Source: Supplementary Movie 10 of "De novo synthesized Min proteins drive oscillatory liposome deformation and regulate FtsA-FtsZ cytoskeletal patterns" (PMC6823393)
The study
The authors make E. coli Min proteins from their genes in a cell-free expression mix (PURE system), and test what they do on flat supported lipid bilayers and inside liposomes, alone or together with the division proteins FtsA and FtsZ. MinD and MinE bind membranes; MinC binds MinD and inhibits FtsZ polymerization; FtsA anchors FtsZ to the membrane.

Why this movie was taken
It is the assay combining the complete Min system with FtsA and FtsZ. There are no cells. FtsA, MinC and MinD/MinE were made in separate tube reactions, mixed with 3 µM purified FtsZ-Alexa647, ATP and GTP, and put on a DOPC/DOPG bilayer on glass at 37 °C. The grey signal is FtsZ-Alexa647, the only fluorescent readout; the Min proteins and FtsA are not seen directly. Confocal microscope, one panel. Two recordings appear to be played one after the other (first and last frames show different fields). Scale bar 10 µm. Frame interval and duration are not stated, and no clock is visible in the frames supplied.

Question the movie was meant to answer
How is FtsZ distributed on the membrane when MinC, MinD and MinE are all present, and does this change over time?

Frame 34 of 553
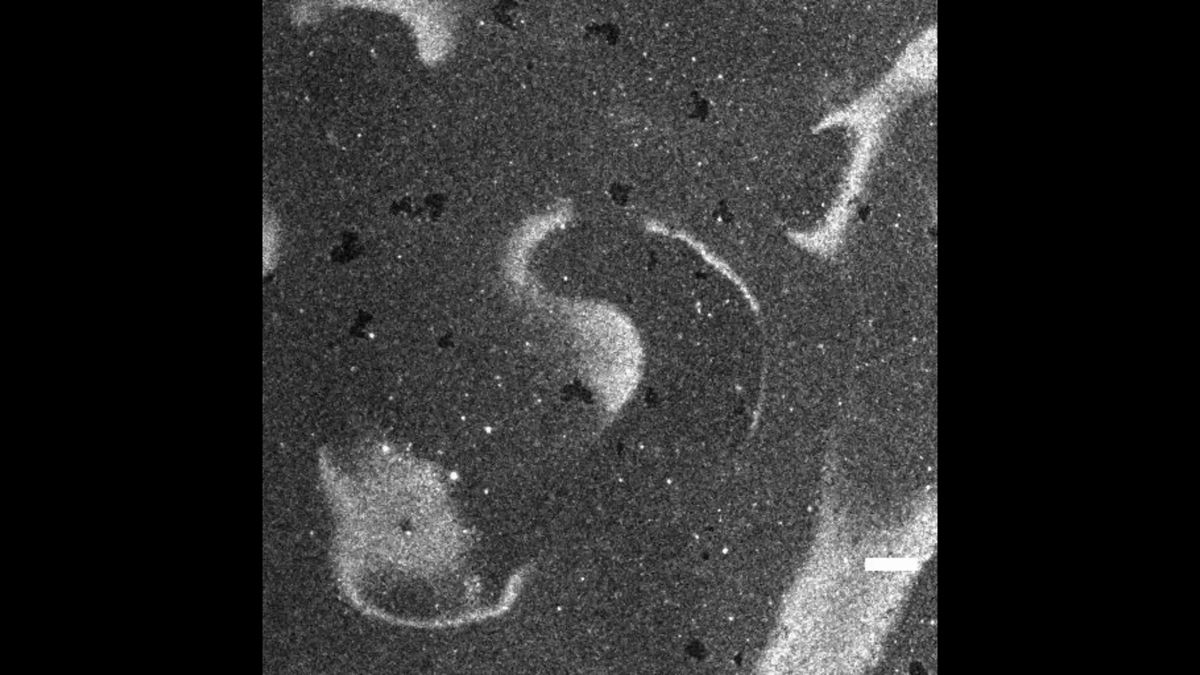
The membrane here carries a rebuilt version of the E. coli division-site selector. FtsA, using ATP, binds the bilayer and anchors FtsZ, which polymerizes with GTP. MinD-ATP also binds the membrane and recruits MinC, which disrupts FtsZ polymers; MinE then triggers MinD's ATP hydrolysis and release. In cells this cycle sweeps MinCD from pole to pole, leaving midcell most permissive for FtsZ. On flat bilayers in other work, MinD and MinE form travelling waves, so the test is whether MinC lets those waves dictate where FtsZ can stay attached.

FtsZ is already unevenly distributed: it is concentrated in broad patches, bands and thin arcs tens of micrometres long, while most of the membrane between them holds little. Some patches end abruptly on one side and fade gradually on the other, and the arcs curve like fronts. That asymmetry fits FtsZ being cleared by passing MinCD-rich zones and rebinding behind or ahead of them, but Min is unlabelled and one frame cannot show motion or its direction. Static FtsA-FtsZ domains remain possible. No individual filaments are resolved within the patches. The small, ragged FtsZ-poor spots are probably bilayer defects or adhering material, and if they stay put they will serve as landmarks for any moving pattern.

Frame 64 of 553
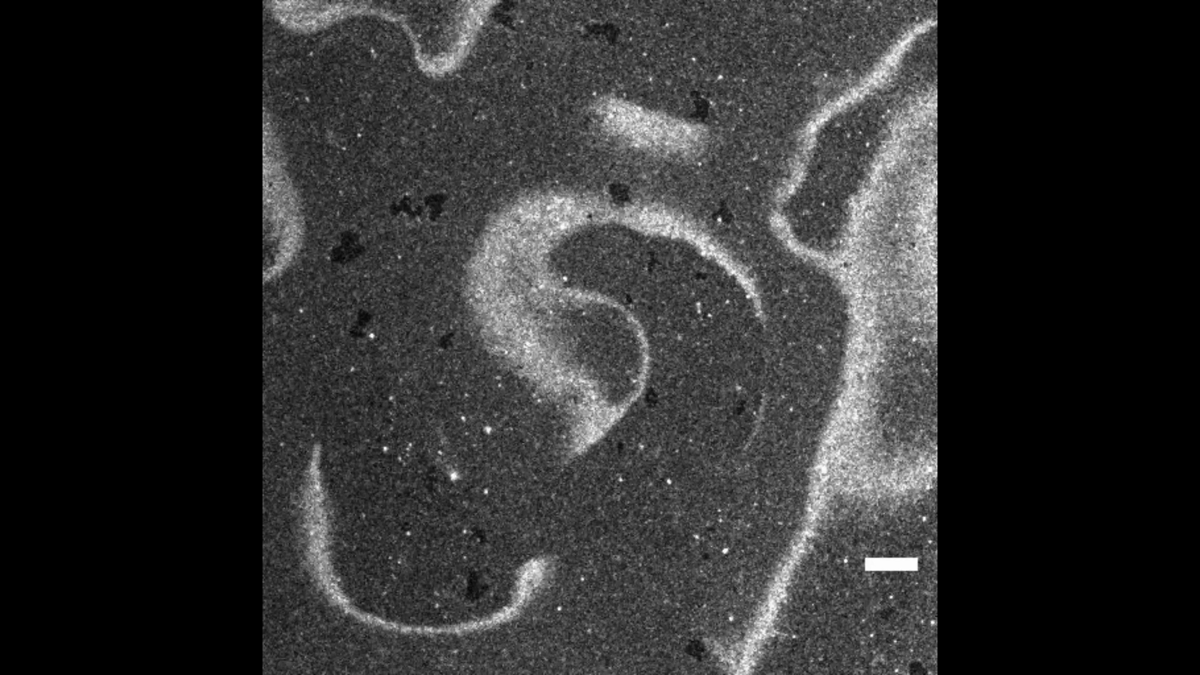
FtsZ is leaving some membrane regions while attaching in others, so static FtsA-FtsZ domains no longer explain the pattern; the ragged defects stay put, ruling out drift. The lower-left patch shrinks and fades by about frame 54, leaving only its curved rim. The central patch spreads outward along its diffuse side and, from about frame 49, empties just inside its sharp edge, leaving a thin FtsZ line there. A separate patch brightens in place near the top, as expected if FtsZ binds from solution rather than sliding along the bilayer.

Simultaneous gain and loss argue against general GTP exhaustion. Probably MinCD spreads into cleared areas and breaks up FtsZ polymers, while MinE-driven MinD release lets FtsZ return elsewhere. The sharp edges barely move, so they are not simply fast travelling fronts, as I suggested; the persistent rims may be narrow MinCD-poor seams between MinCD-rich zones, a guess since Min is unlabelled.

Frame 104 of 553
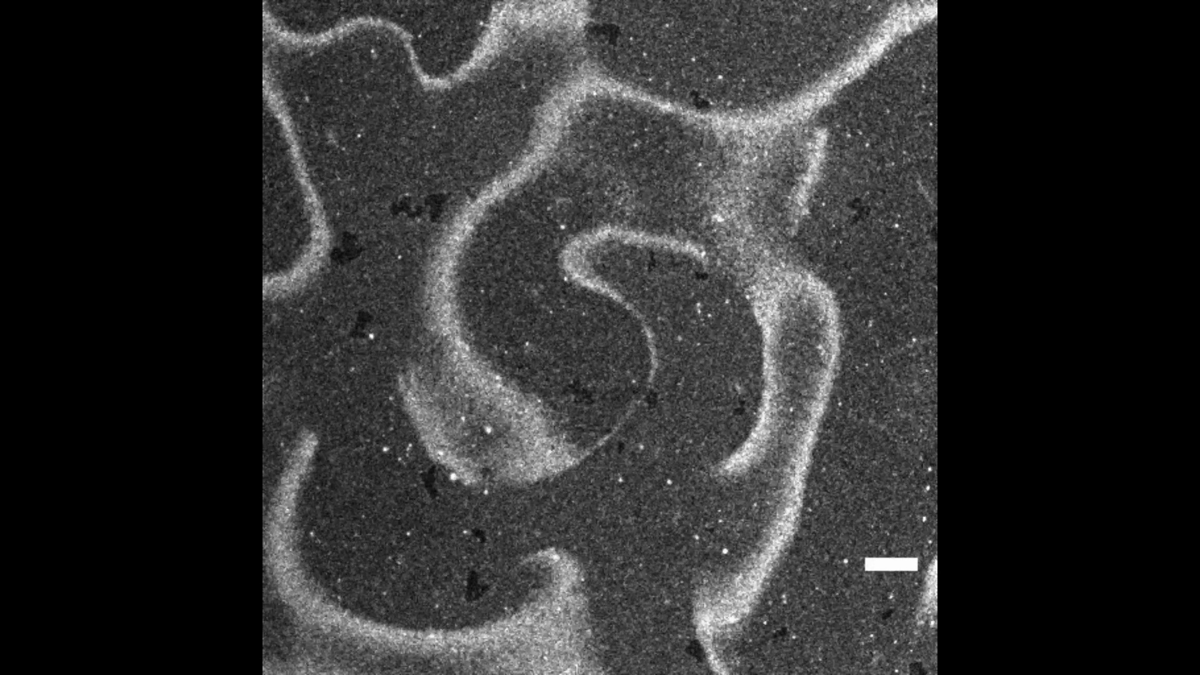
FtsZ is cycling: zones fill, merge and empty again, while the ragged defects stay put. The small upper patch spreads, joins the central crescent and then the right-hand band by about frames 84–91, and its interior is already clearing by frame 91. Over the same stretch the large right-hand patch loses FtsZ, leaving its left rim. The crescent's left limb shifts outward by several micrometres as its inner side clears, so part of the pattern does travel; my remark that edges barely move was too general.

Thin residual lines look like places where FtsZ recovers first. A faint line inside the right-hand band thickens, the lower-left arc broadens outward, and a new patch fills beside another faint line. Probably a MinCD-poor seam keeps FtsA-anchored polymer, then widens as MinE releases neighbouring MinD and MinC leaves with it; the next MinCD arrival clears the filled zone. Repeated filling makes irreversible FtsZ loss unlikely. MinC need not be the only agent: in other work MinD and MinE waves without MinC also push FtsA-anchored FtsZ into antiphase patterns (PMC9262947), so the clearing here may combine polymer inhibition by MinC with exclusion of the anchored protein by MinDE.

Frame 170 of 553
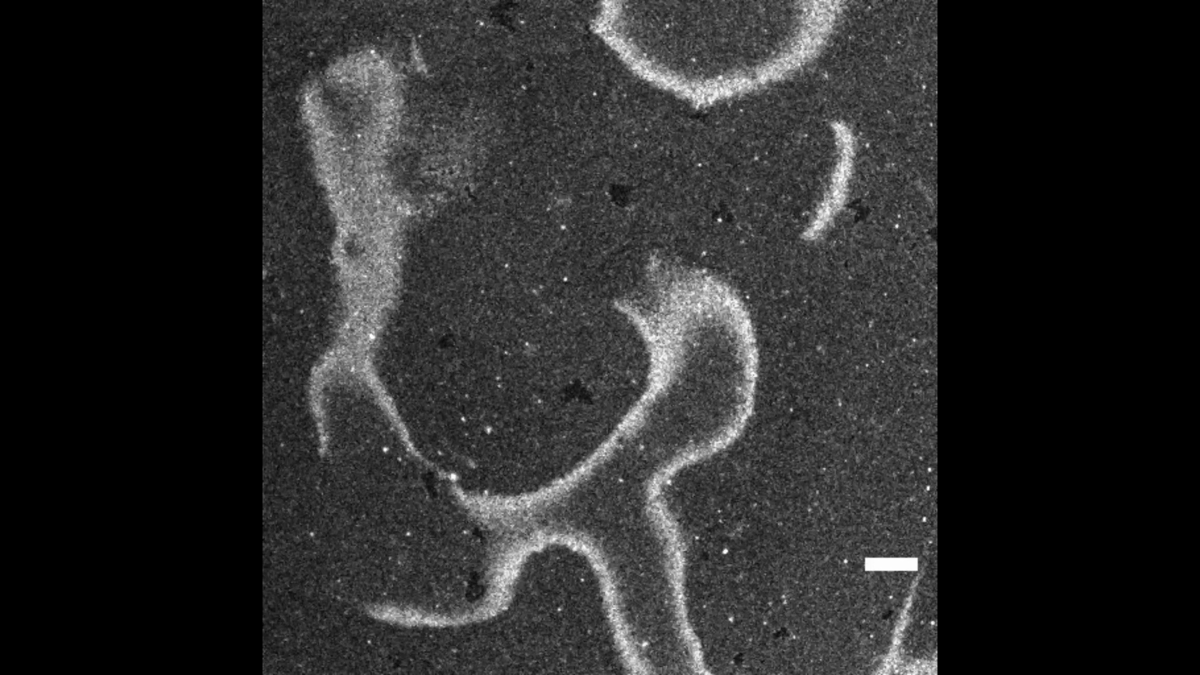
FtsZ repeats its fill-and-clear cycle, and now with a clear direction. The two limbs of the right-hand band merge into a filled patch by about frames 115–126. FtsZ then disappears from the patch's far side, first in its upper half, by about frame 142, and only by about frame 154 in its lower half, leaving just the inner rim. The lower part of the central crescent empties from the inside until a thin outer line remains. Both remnants then thicken slowly, mainly away from the freshly cleared membrane and into membrane cleared earlier.

That one-sided regrowth refines my seam idea: a new MinCD zone probably advances through the FtsZ patch and stops at the rear of an older zone. In other work MinE is enriched at the rear of MinD waves, so MinD would leave there first, taking MinC with it and letting FtsZ reassemble on FtsA. Clearing is only somewhat quicker than refilling at a given spot, so release and recovery of FtsZ run at similar rates. At upper left, converging bands fill and one flank is already fading, so the regions are not synchronized.

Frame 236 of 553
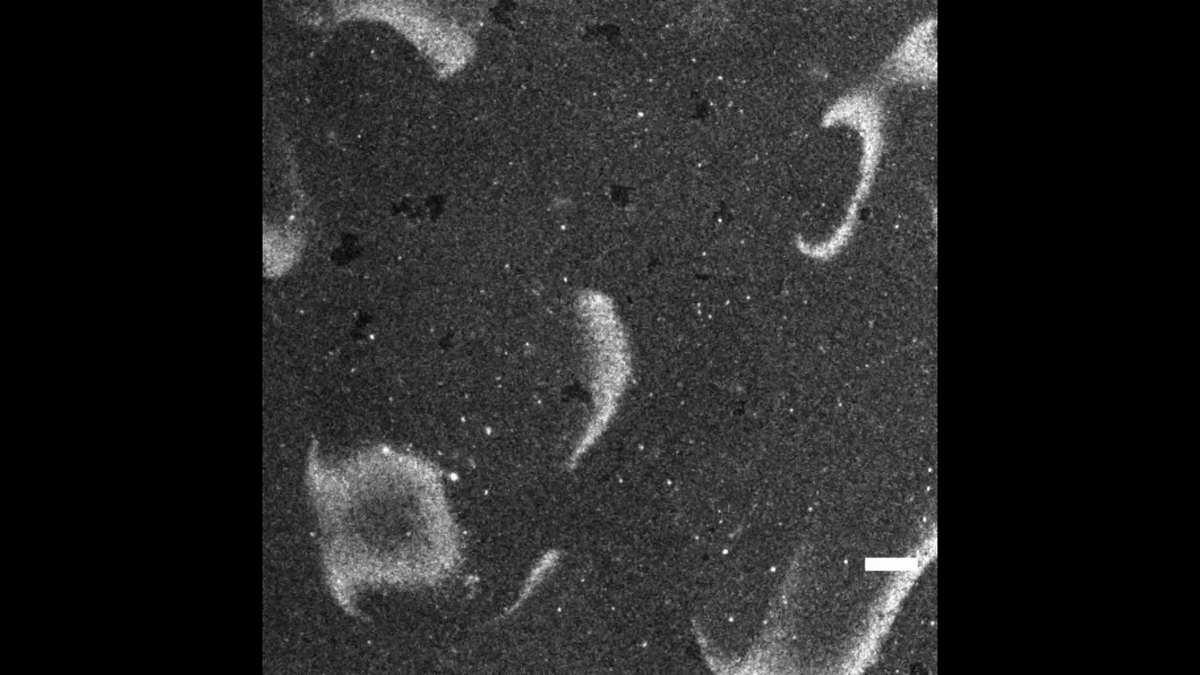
FtsZ-bearing membrane closes in on FtsZ-poor zones, then FtsZ lets go. The facing limbs of the branched band thicken into the gap between them until it is filled by frame 203. By frame 214 most of that FtsZ has faded in place, leaving an arc on its inner flank. The upper ring closes more slowly into a disc and is gone by frame 236, while a lower-left loop is still filling inward.

Probably each enclosed MinCD zone shrinks as MinE releases MinD at its margin, and FtsZ reassembles on FtsA behind it. MinD then rebinds with MinC and disrupts the polymers. Some patches dim almost throughout, so MinCD need not advance through each as a narrow front, as I suggested; broad, nearly simultaneous rebinding fits better here. The surviving arc again thickens toward older cleared membrane, which supports FtsZ recovery at the rear of a MinCD zone, although Min remains unseen.

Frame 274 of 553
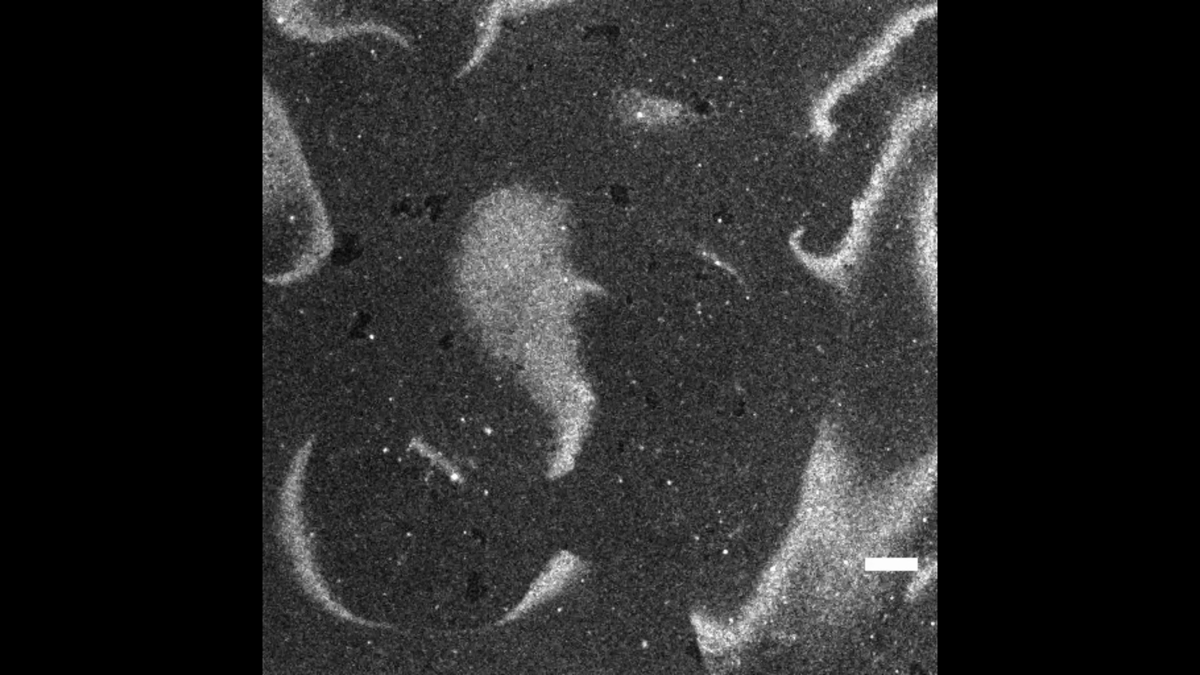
FtsZ occupies the membrane as a moving zone, and the patch in the lower left shows its order clearly. FtsZ fills the ring's hole by frame 249 while the outer margin is already retreating; the disc then shrinks and dims inward, almost gone by frame 268. Membrane that regained FtsZ first largely loses it first, so a new MinCD zone probably closes in behind the recovering one. Here clearing has a direction, which limits the broad, simultaneous rebinding I proposed to some patches.

Thin FtsZ lines survive at two old edges of the disc, and the left one shifts outward, away from freshly cleared membrane. The central crescent spreads into long-cleared membrane and merges with FtsZ that appears separately from about frame 255, while its opposite edge retreats. That separate start fits local MinD release followed by FtsZ assembly from solution on FtsA. At upper right, the branched band splits in two, probably where MinCD broke through the junction.

The layout now resembles the opening one again, with a central crescent, a lower-left arc and a branched band at upper right, after roughly 200 frames without likeness. The irregular patches therefore belong to a slow, near-repeating cycle with regions out of step, as expected if a Min oscillation keeps its local phases.

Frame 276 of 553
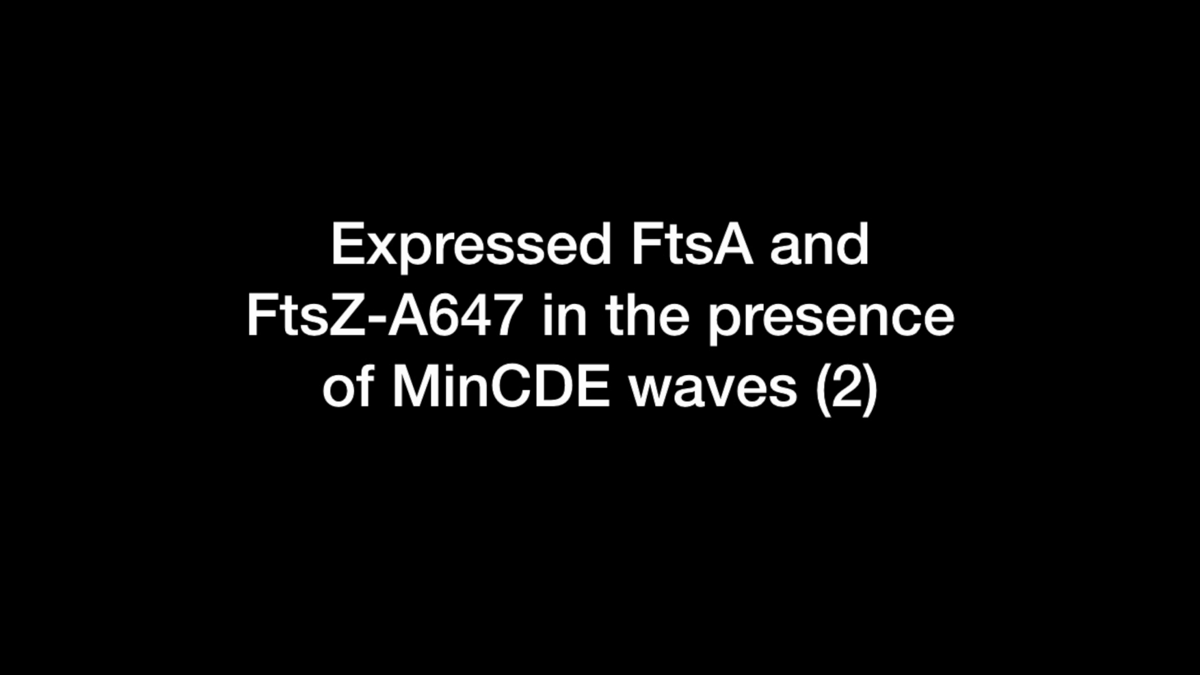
The first recording ends with the FtsZ pattern still active: at its last frame, FtsZ-rich patches and thin arcs still sit beside depleted membrane, so neither ATP nor GTP had visibly run out. What follows is a title card announcing a second recording of expressed FtsA and FtsZ-A647 with MinCDE waves, so the loss of signal is an edit and not FtsZ leaving the bilayer. The authors' word "waves" supports reading the cleared zones as Min-rich, but Min is still unlabelled.

The second recording can show whether the behaviour is reproducible. If Min cycling drives it, FtsZ should again fill and clear in repeated rounds while defects stay put, even if the pattern's shape or pace differs. Positions and timing cannot be carried over from the first field. A repeat would not say what MinC adds; for that the same study's MinC-free recording is the comparison. There FtsZ still shows travelling waves, but only as a faint modulation of a persistent mesh, so MinDE probably sets the rhythm while MinC deepens the clearing.

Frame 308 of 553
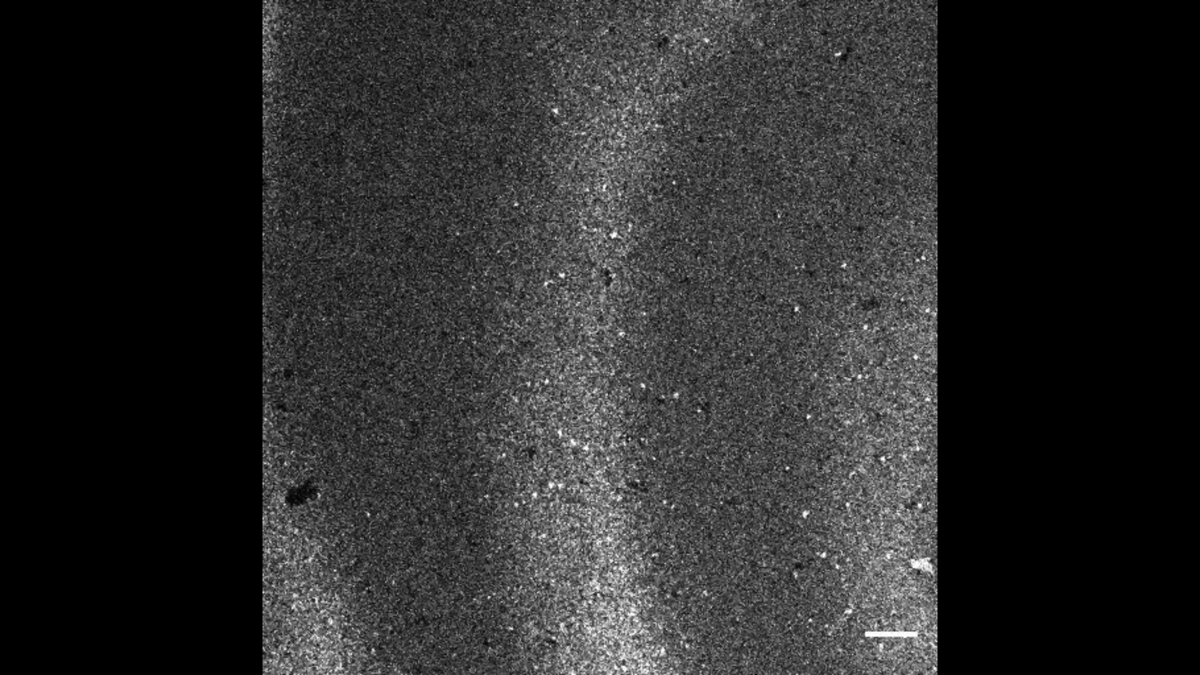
In the second recording FtsZ again occupies only part of the membrane, so the uneven pattern is not peculiar to the first field. Here FtsZ forms a broad, diffuse band running the length of the field, with similar zones at the lower left and right, rather than the branched bands, arcs and discs seen earlier. The zones lie roughly 55–60 µm apart in the lower half, a spacing within the range of Min waves on flat bilayers in other work, so parallel MinCD wave trains probably set the period.

The central band ends more steeply on its right flank than its left, consistent with rapid MinCD-driven clearing on one side and gradual FtsZ recovery on the other, but motion must show which is which. Contrast is modest: the depleted membrane still gives signal, from residual bound FtsZ or FtsZ in solution. The small bright spots are probably FtsZ clusters or aggregates; if they persist through clearing, they resist MinC or are not dynamic polymer.

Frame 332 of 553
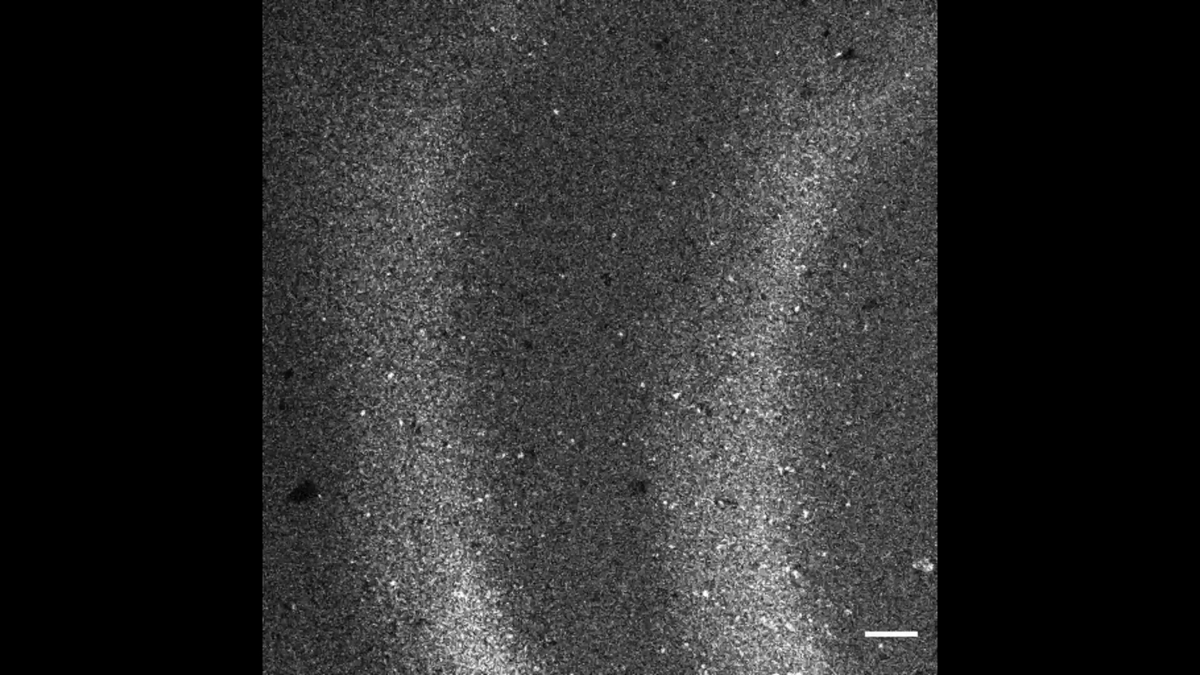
FtsZ now occupies the membrane as a travelling wave: both long bands move left together by roughly 25–30 µm, about half their spacing, while the defects stay in place. The lower-left zone leaves the field by about frame 320. FtsZ attaches along each band's diffuse left flank and detaches along its steeper right flank, which settles the direction left open earlier. Probably a MinCD front invades each band from the right and breaks up its polymers, while ahead of the band MinE is releasing MinD, and MinC with it, from an older zone, letting FtsZ reassemble on FtsA.

The small bright clusters are overtaken rather than carried along, so FtsZ is exchanging with solution, not sliding as a sheet. Many dim once the band has passed and others brighten as it arrives, while a few persist; most therefore seem partly dynamic, not inert aggregates as I suggested. The near-constant spacing supports a regular MinCD wave train, though Min is unlabelled.

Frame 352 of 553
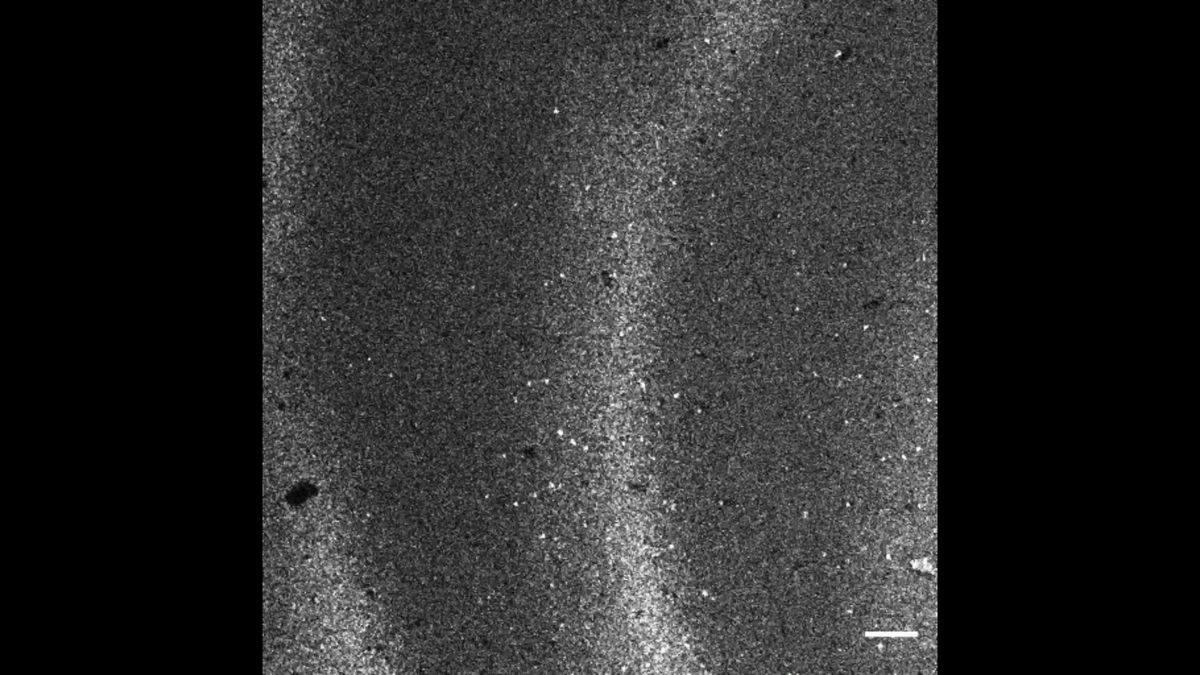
FtsZ is starting another round of binding: a third zone brightens at the right margin, broadly and diffusely by about frame 349, on membrane cleared one band earlier. It sits close to 60 µm behind the central band, near the existing spacing, which supports a repeating MinCD wave train, though Min remains unlabelled. The two older bands travel another 25 µm or so left, and the left one is now leaving the field.

The band's two flanks do not move quite alike. In its lower half, FtsZ clears from the right at a steady 1.2–1.3 µm per frame, while the left edge slows to about half that around frames 334–340, sharpens, and then spreads again as a faint shoulder; the band narrows from about 24 to 18 µm meanwhile. The edge never stops. Clearing by Min is probably continuous, whereas FtsZ recovery is more variable, as expected if it waits on both MinD and MinC leaving and new polymer forming. The older band's left edge slows over the same frames, so a field-wide cause is also possible. Small clusters brighten within the shoulder before the main crest arrives, perhaps as sites where FtsZ reassembles first.

